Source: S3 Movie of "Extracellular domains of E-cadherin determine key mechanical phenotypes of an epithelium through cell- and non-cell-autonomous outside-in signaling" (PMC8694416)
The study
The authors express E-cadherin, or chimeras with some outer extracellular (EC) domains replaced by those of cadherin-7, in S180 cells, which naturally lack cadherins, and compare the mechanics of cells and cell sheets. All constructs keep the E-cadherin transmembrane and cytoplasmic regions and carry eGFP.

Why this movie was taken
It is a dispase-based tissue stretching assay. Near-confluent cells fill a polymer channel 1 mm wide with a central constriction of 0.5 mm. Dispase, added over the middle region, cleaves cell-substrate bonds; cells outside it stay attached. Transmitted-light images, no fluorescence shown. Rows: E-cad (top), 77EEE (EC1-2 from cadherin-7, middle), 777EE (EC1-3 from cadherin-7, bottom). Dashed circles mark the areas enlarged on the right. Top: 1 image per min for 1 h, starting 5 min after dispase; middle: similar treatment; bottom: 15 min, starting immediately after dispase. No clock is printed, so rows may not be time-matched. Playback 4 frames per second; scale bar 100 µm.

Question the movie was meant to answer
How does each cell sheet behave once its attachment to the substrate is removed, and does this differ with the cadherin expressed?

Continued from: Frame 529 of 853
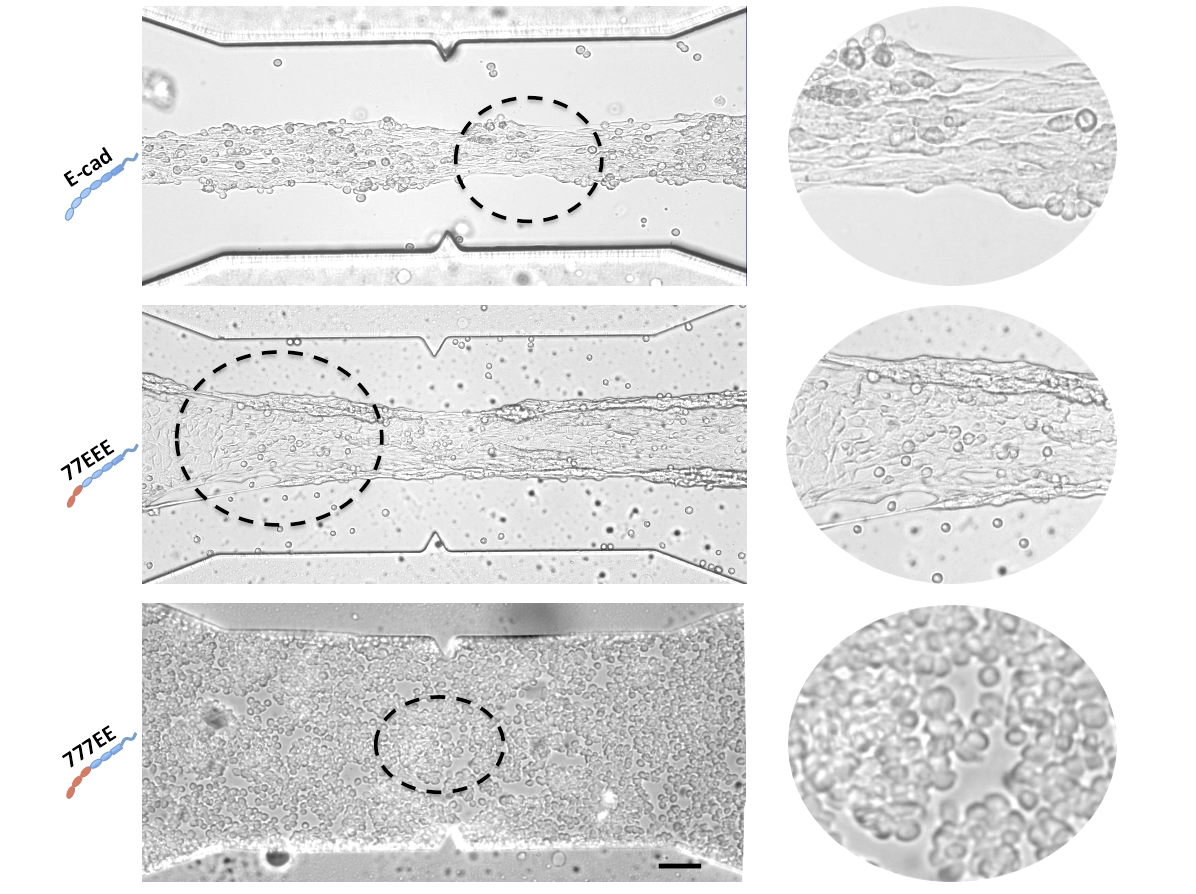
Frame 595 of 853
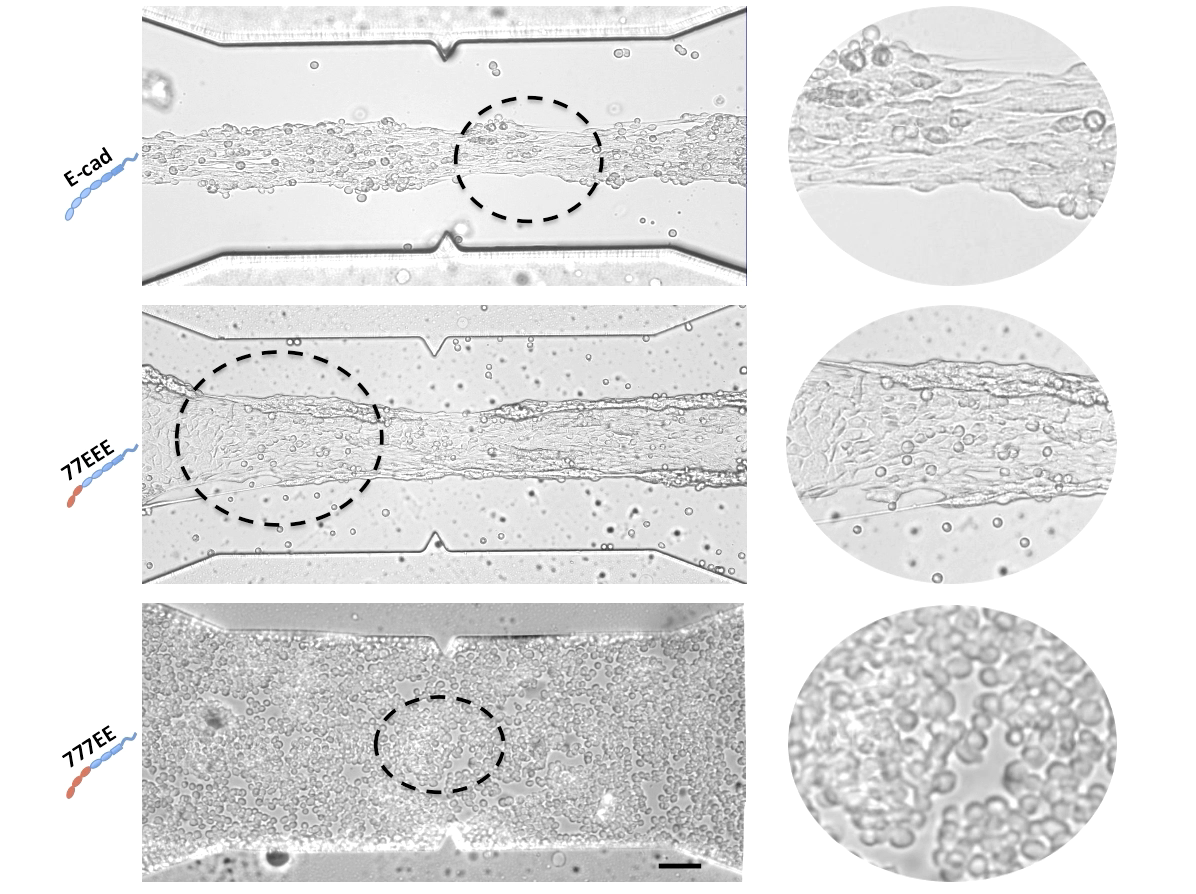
The 77EEE sheet starts to fail locally. Along the lower edge of the enlarged region, a taut lip of thin tissue, which has bordered an opening beside a fine marginal thread throughout, snaps at one end in a single image step and shrinks back into a short, blunt stub. Its recoil shows that the margin was under tension, and either a cell-cell contact or a stretched cell must have given way. The fine thread and the rest of the interior stay continuous, so the sheet as a whole still bears its load. Farther from the constriction, parts of the upper cord and the lower margin become bulkier as rounded cells gather, while loose cells beside the sheet barely move, so this is probably contraction or rolling of tissue losing anchorage.

The E-cad strip keeps creeping and stretching. The marginal cluster moves about half a cell diameter farther from the constriction and starts leaving the enlarged view, while cells nearer it move less and the elongated cells between remain joined.

The 777EE cells stay in clumps around the open gap. A few at its edge shift or swap contacts, but the clumps neither rejoin nor pull the layer off the walls, as in the earlier passes.

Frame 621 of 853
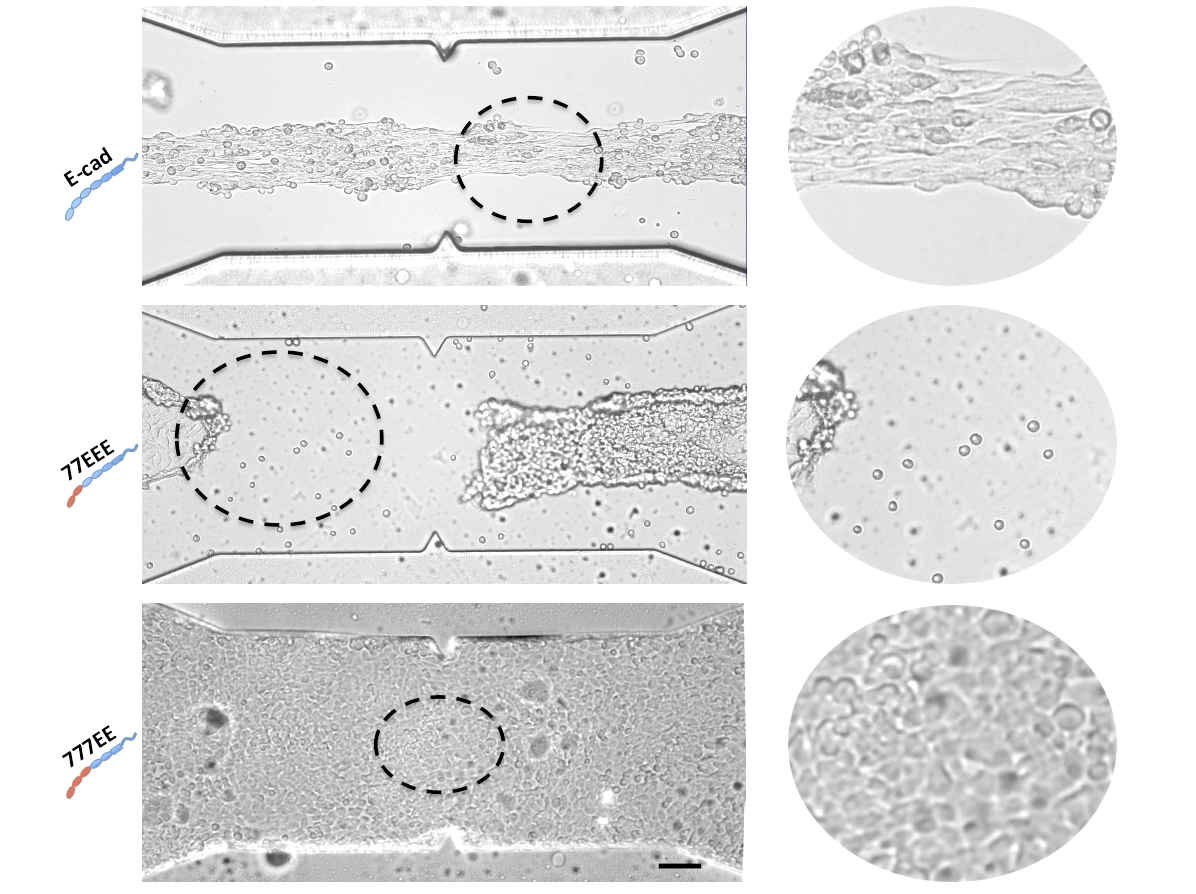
The 77EEE sheet fails under its own tension. A tear opens from the thin lower margin in the enlarged region, where the marginal lip had just snapped, beside the waist rather than at it, while the upper cord still bridges the gap. That cord, probably overloaded, then gives way, and within about two image steps both halves have recoiled toward their anchored ends. The larger stump shortens, widens and thickens into packed, rounded cells, while loose cells nearby barely move, so stored tension rather than medium flow drives the recoil. The slow narrowing before it had therefore kept the sheet under a considerable load, and the snapped lip probably marked the weak point from which the tear spread. Cells stay together within the stumps, so 77EEE junctions carry tension across a sheet but eventually part, through cell-cell contacts or torn cells.

The E-cad strip stays joined and creeps only slightly, though the rows may not be time-matched. The 777EE row restarts with an intact layer, another replay rather than healing.

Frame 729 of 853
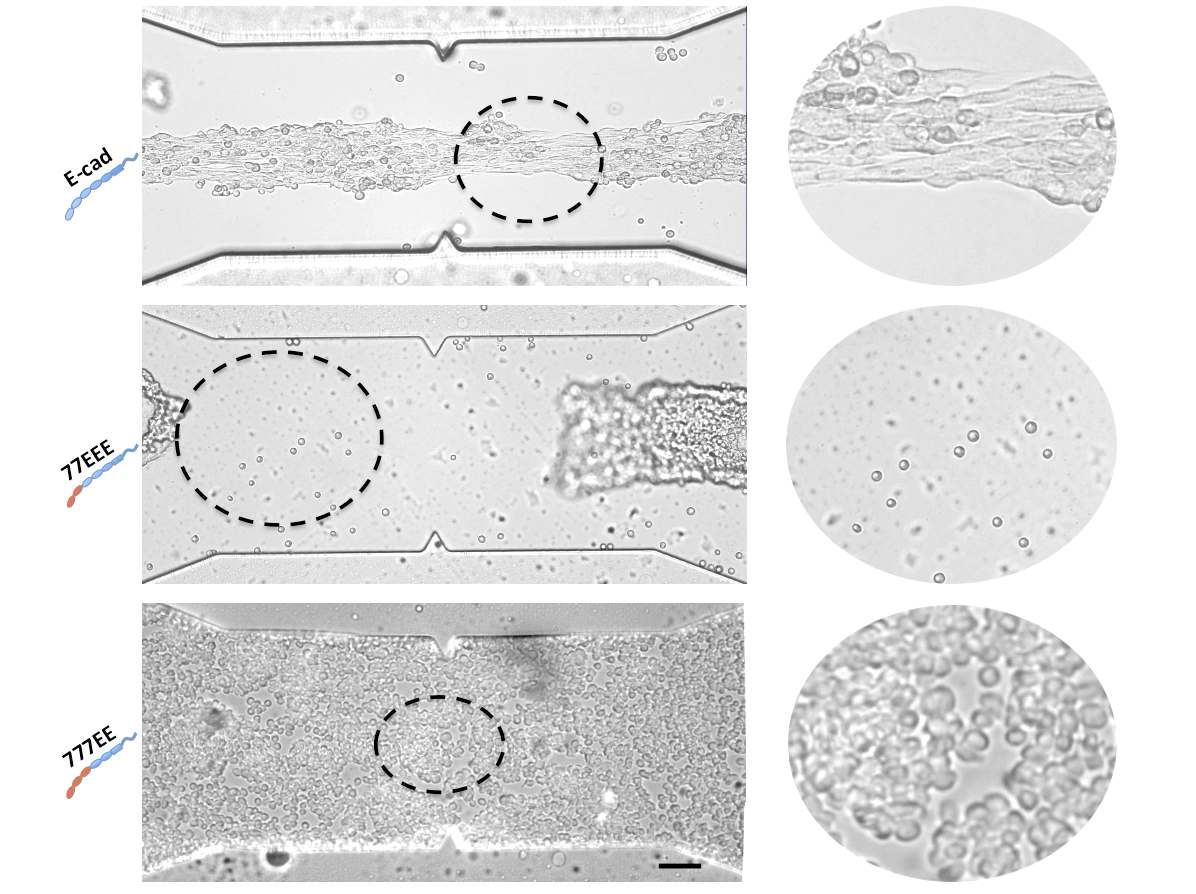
The torn 77EEE sheet keeps shortening after its recoil, quickly at first and then ever more slowly. The stump beyond the constriction draws its free end back by roughly another 200 µm: about 90 µm of this comes within a single image update, and the rest is spread over the next eight or so. The opposite stump leaves the enlarged view. Loose cells nearby hardly move, so flow is not carrying the tissue. The snap and the first fast step probably released stored elastic tension, whereas the later creep fits continued actomyosin contraction and cell rearrangement. The retreating end blurs, probably because it thickens or lifts away from the substrate. Its cells stay packed together, so many 77EEE contacts still hold even though the sheet failed.

The E-cad strip remains unbroken. Rounded cells on its surface become more distinct near the constriction, and the upper strands settle closer to the elongated cells below, consistent with slow narrowing under lengthwise tension.

The 777EE row repeats its known course: cells round up and gaps spread between clumps without sheet-wide recoil, adding no independent evidence.

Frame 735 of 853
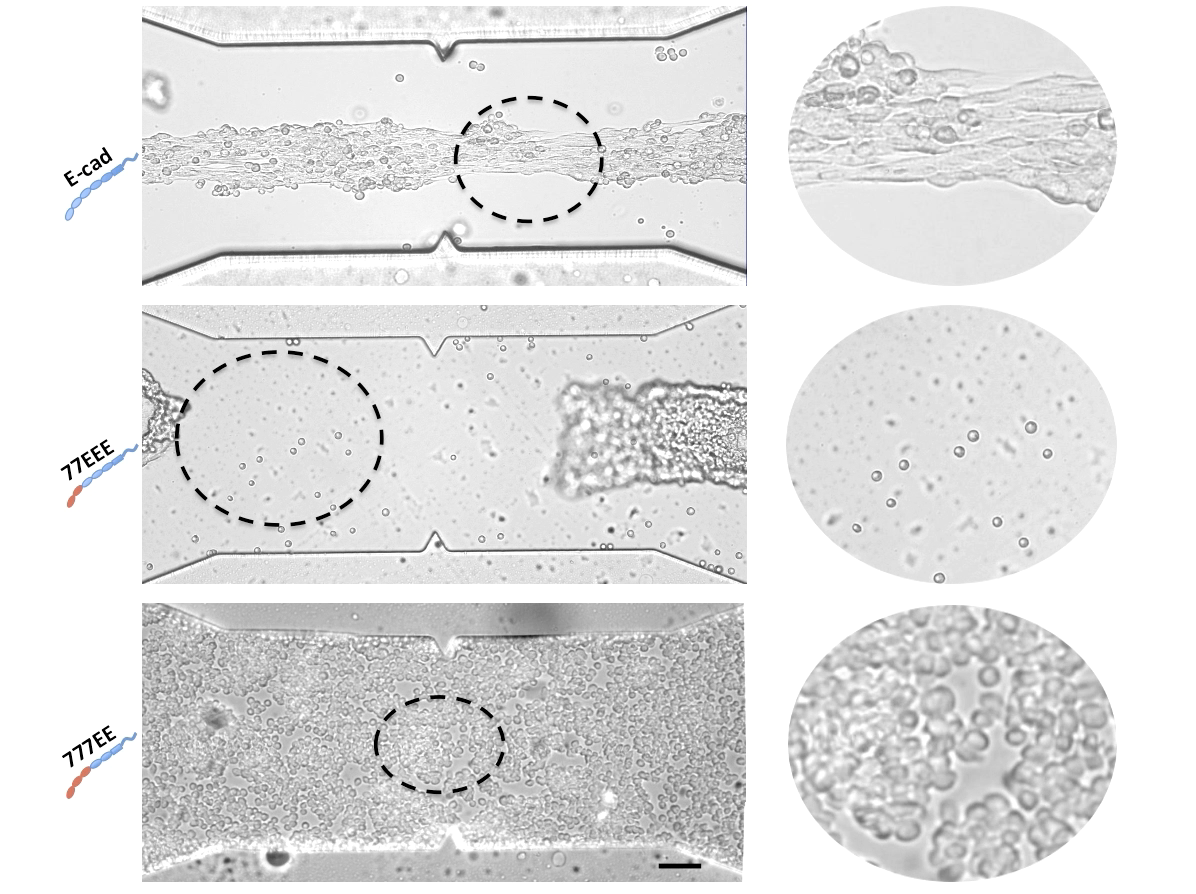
None of the three sheets changes mechanical state over this short step. The torn 77EEE stumps keep their length and packed form, and even the loose cells stay in place, so this row may still show the same recorded image. It is therefore no evidence that the slow retraction has ended.

The E-cad strip still carries its load unbroken. In its enlarged region, a few rounded cells and the margin farthest from the constriction shift by a fraction of a cell diameter, while the elongated cells stay joined end to end. This fits continued slow creep through intact junctions, although so small a shift adds little.

The 777EE layer remains in clumps that neither rejoin nor pull off the walls. Its gaps look clearer beside the constriction because an out-of-focus shadow has moved off the tissue, as in earlier passes of this replayed recording. They are not evidence of fresh rupture, and the enlarged cells have not visibly moved.

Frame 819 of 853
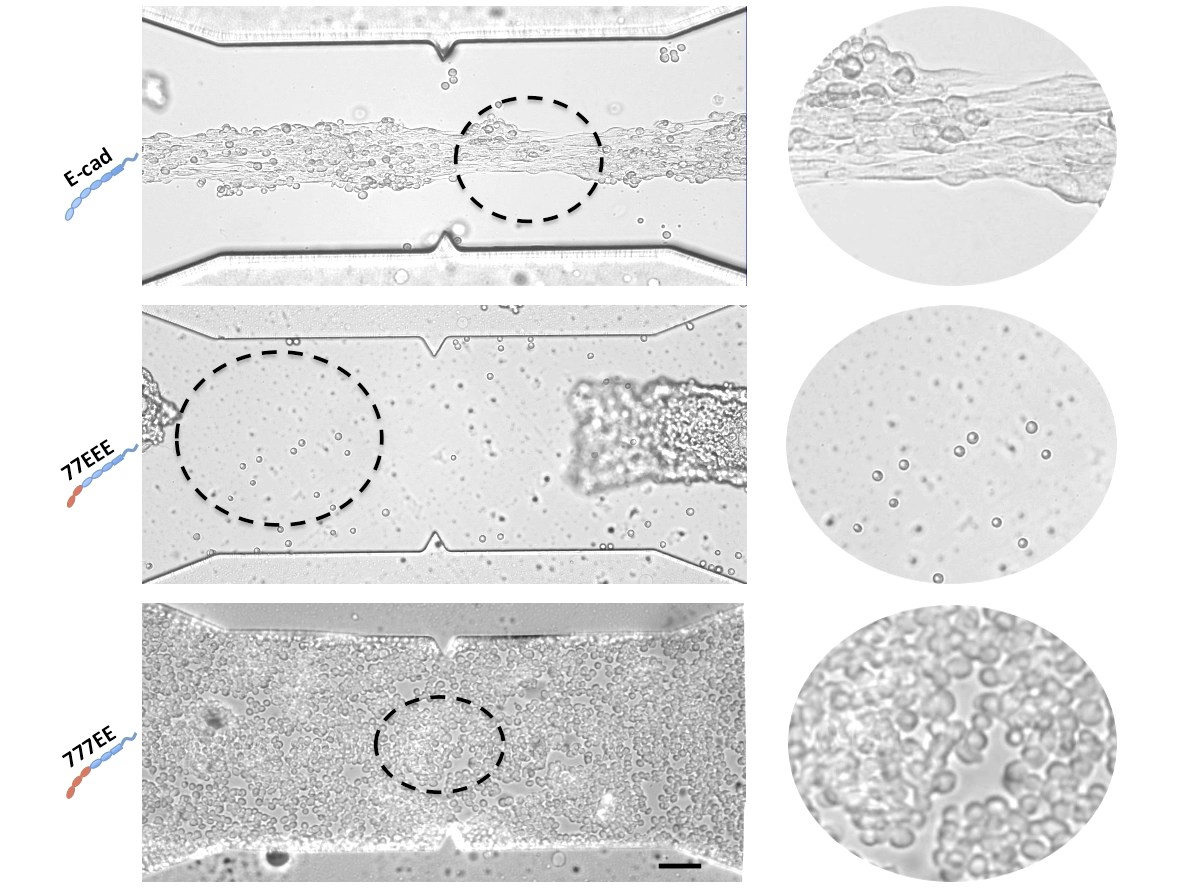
The torn 77EEE sheet is running down: both stumps still shorten, but far more slowly than before. The larger stump's blurred free end draws back by only about 30 µm, in small steps, and the opposite stump shrinks slightly, while loose cells between them stay almost still. Most stored tension has therefore probably been spent, leaving residual actomyosin contraction and cell rearrangement working against the tissue's own viscosity and its anchored end. Cells remain packed within each stump, so many 77EEE contacts outlast the rupture.

The E-cad strip remains unbroken. Its elongated cells stay joined end to end, while rounded cells on its surface and the lower margin shift by a fraction of a cell diameter. A loose pair of cells near the constriction moves farther than the strip, so some medium flow could contribute to these small shifts.

The 777EE cells bordering the main gap change position and partners, but the clumps neither reunite nor pull the layer off the walls. This repeats earlier passes and adds no independent evidence.

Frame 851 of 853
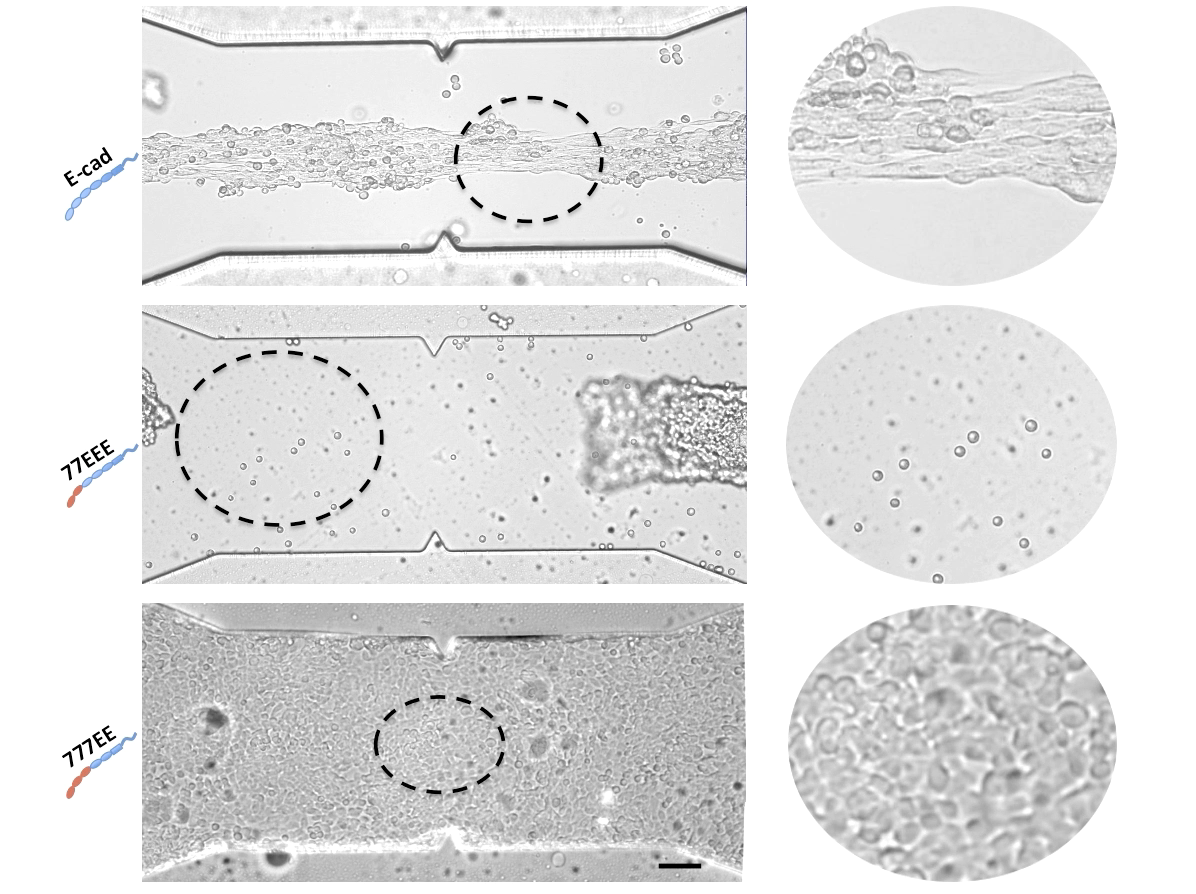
The two halves of the torn 77EEE sheet are still shortening slowly. The larger stump's blurred end draws back by roughly another 30 µm and the opposite stump by less, while most loose cells stay put. Residual contraction therefore probably continues in tissue whose cells still hold together.

The E-cad strip ends the movie unbroken. Its elongated cells stay joined end to end, and only surface cells and a bulge on the lower margin shift by a fraction of a cell diameter.

The 777EE layer looks whole again only because its recording restarts, not because its contacts reform.

Three behaviours thus emerge: E-cad junctions carry load while the strip creeps, 77EEE junctions carry it until the sheet snaps, and 777EE contacts give way locally before the sheet retracts. This suggests that swapping the outer domains weakens cohesion, more so with EC1-3. However, each row shows one sheet, timing may differ, the 777EE record is short, and differences in cadherin level or contractility could contribute.

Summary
S180 cells in these sheets hold together through the introduced cadherin, whose tail is known to link to contractile actomyosin. Dispase removes substrate anchorage in the middle, so load shifts to cell-cell contacts. The E-cad sheet had already narrowed into a strip at frame 1 (about 5 min after dispase). Over the next hour it slid along the channel, its cells drew out lengthwise and the strip beside the constriction thinned from roughly 210 to 115 µm without breaking. The 77EEE sheet also came off the walls, and its waist crept from about 190 to 150 µm, mostly before frame 350. A thin lip of its lower margin snapped by frame 595, and the sheet tore there at about frame 607 (about 43 min into the record, if timed like E-cad), recoiled within about two images, then shortened ever more slowly. The 777EE cells rounded up and separated into clumps within about six images (by frame 51) while the layer still reached the walls; the gaps then stopped growing. Its later "recoveries" (starting at about frames 181, 401, 607 and 825) are replays of the 15-min recording.

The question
The movie answers the question partly. The sheets clearly behave differently. E-cad stretches but stays continuous (frames 1, 399, 851), 77EEE carries tension and then snaps (595–621, recoil to 851), and 777EE separates locally without sheet-wide retraction (51, 159, 309). By the nominal times, E-cad was already a narrow strip at 5 min, whereas 777EE had not left the walls by about 15 min, so early timing alone is unlikely to explain that contrast. Later retraction of 777EE cannot be excluded: in the paper's EE7EE movie (S4) the sheet opens gaps and its margins also leave the channel edges. A link to the EC domains is plausible but unproven: each row shows one sheet, dispase exposure may differ, 777EE was not followed longer, and cadherin level, cell density and contractility are not shown.

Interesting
1. The 77EEE tear starts beside the waist, where a taut lip bordering a small opening in the lower margin snapped one or two images earlier (595–621). Failure may depend on local weak contacts or margin defects more than on average stress. The site and order are clear, but the cause is uncertain and there is one event. Laser cuts at margins and waist, with junction and membrane imaging, could test this and show whether contacts or cells break.

2. The torn sheet recoils fast, then shortens ever more slowly (621–851: about 90 µm in one update, then about 165 µm over the rest). Elastic release followed by actomyosin contraction would fit. In keratinocyte sheets lifted with dispase, blebbistatin markedly reduces shrinkage (PMC3599259). I am confident of the slowing, less so of the mechanism. Blebbistatin after rupture should reduce the slow phase if it is active.

3. The 777EE cells separate between clumps but stay in contact within them (103, 159). Adhesion may vary between contacts, or substrate release may be patchy. Dispase damage to the chimera is also possible. I am moderately sure the clumps cohere. Dispase-treated blots, eGFP imaging of junctions and pair-separation forces could distinguish these explanations.

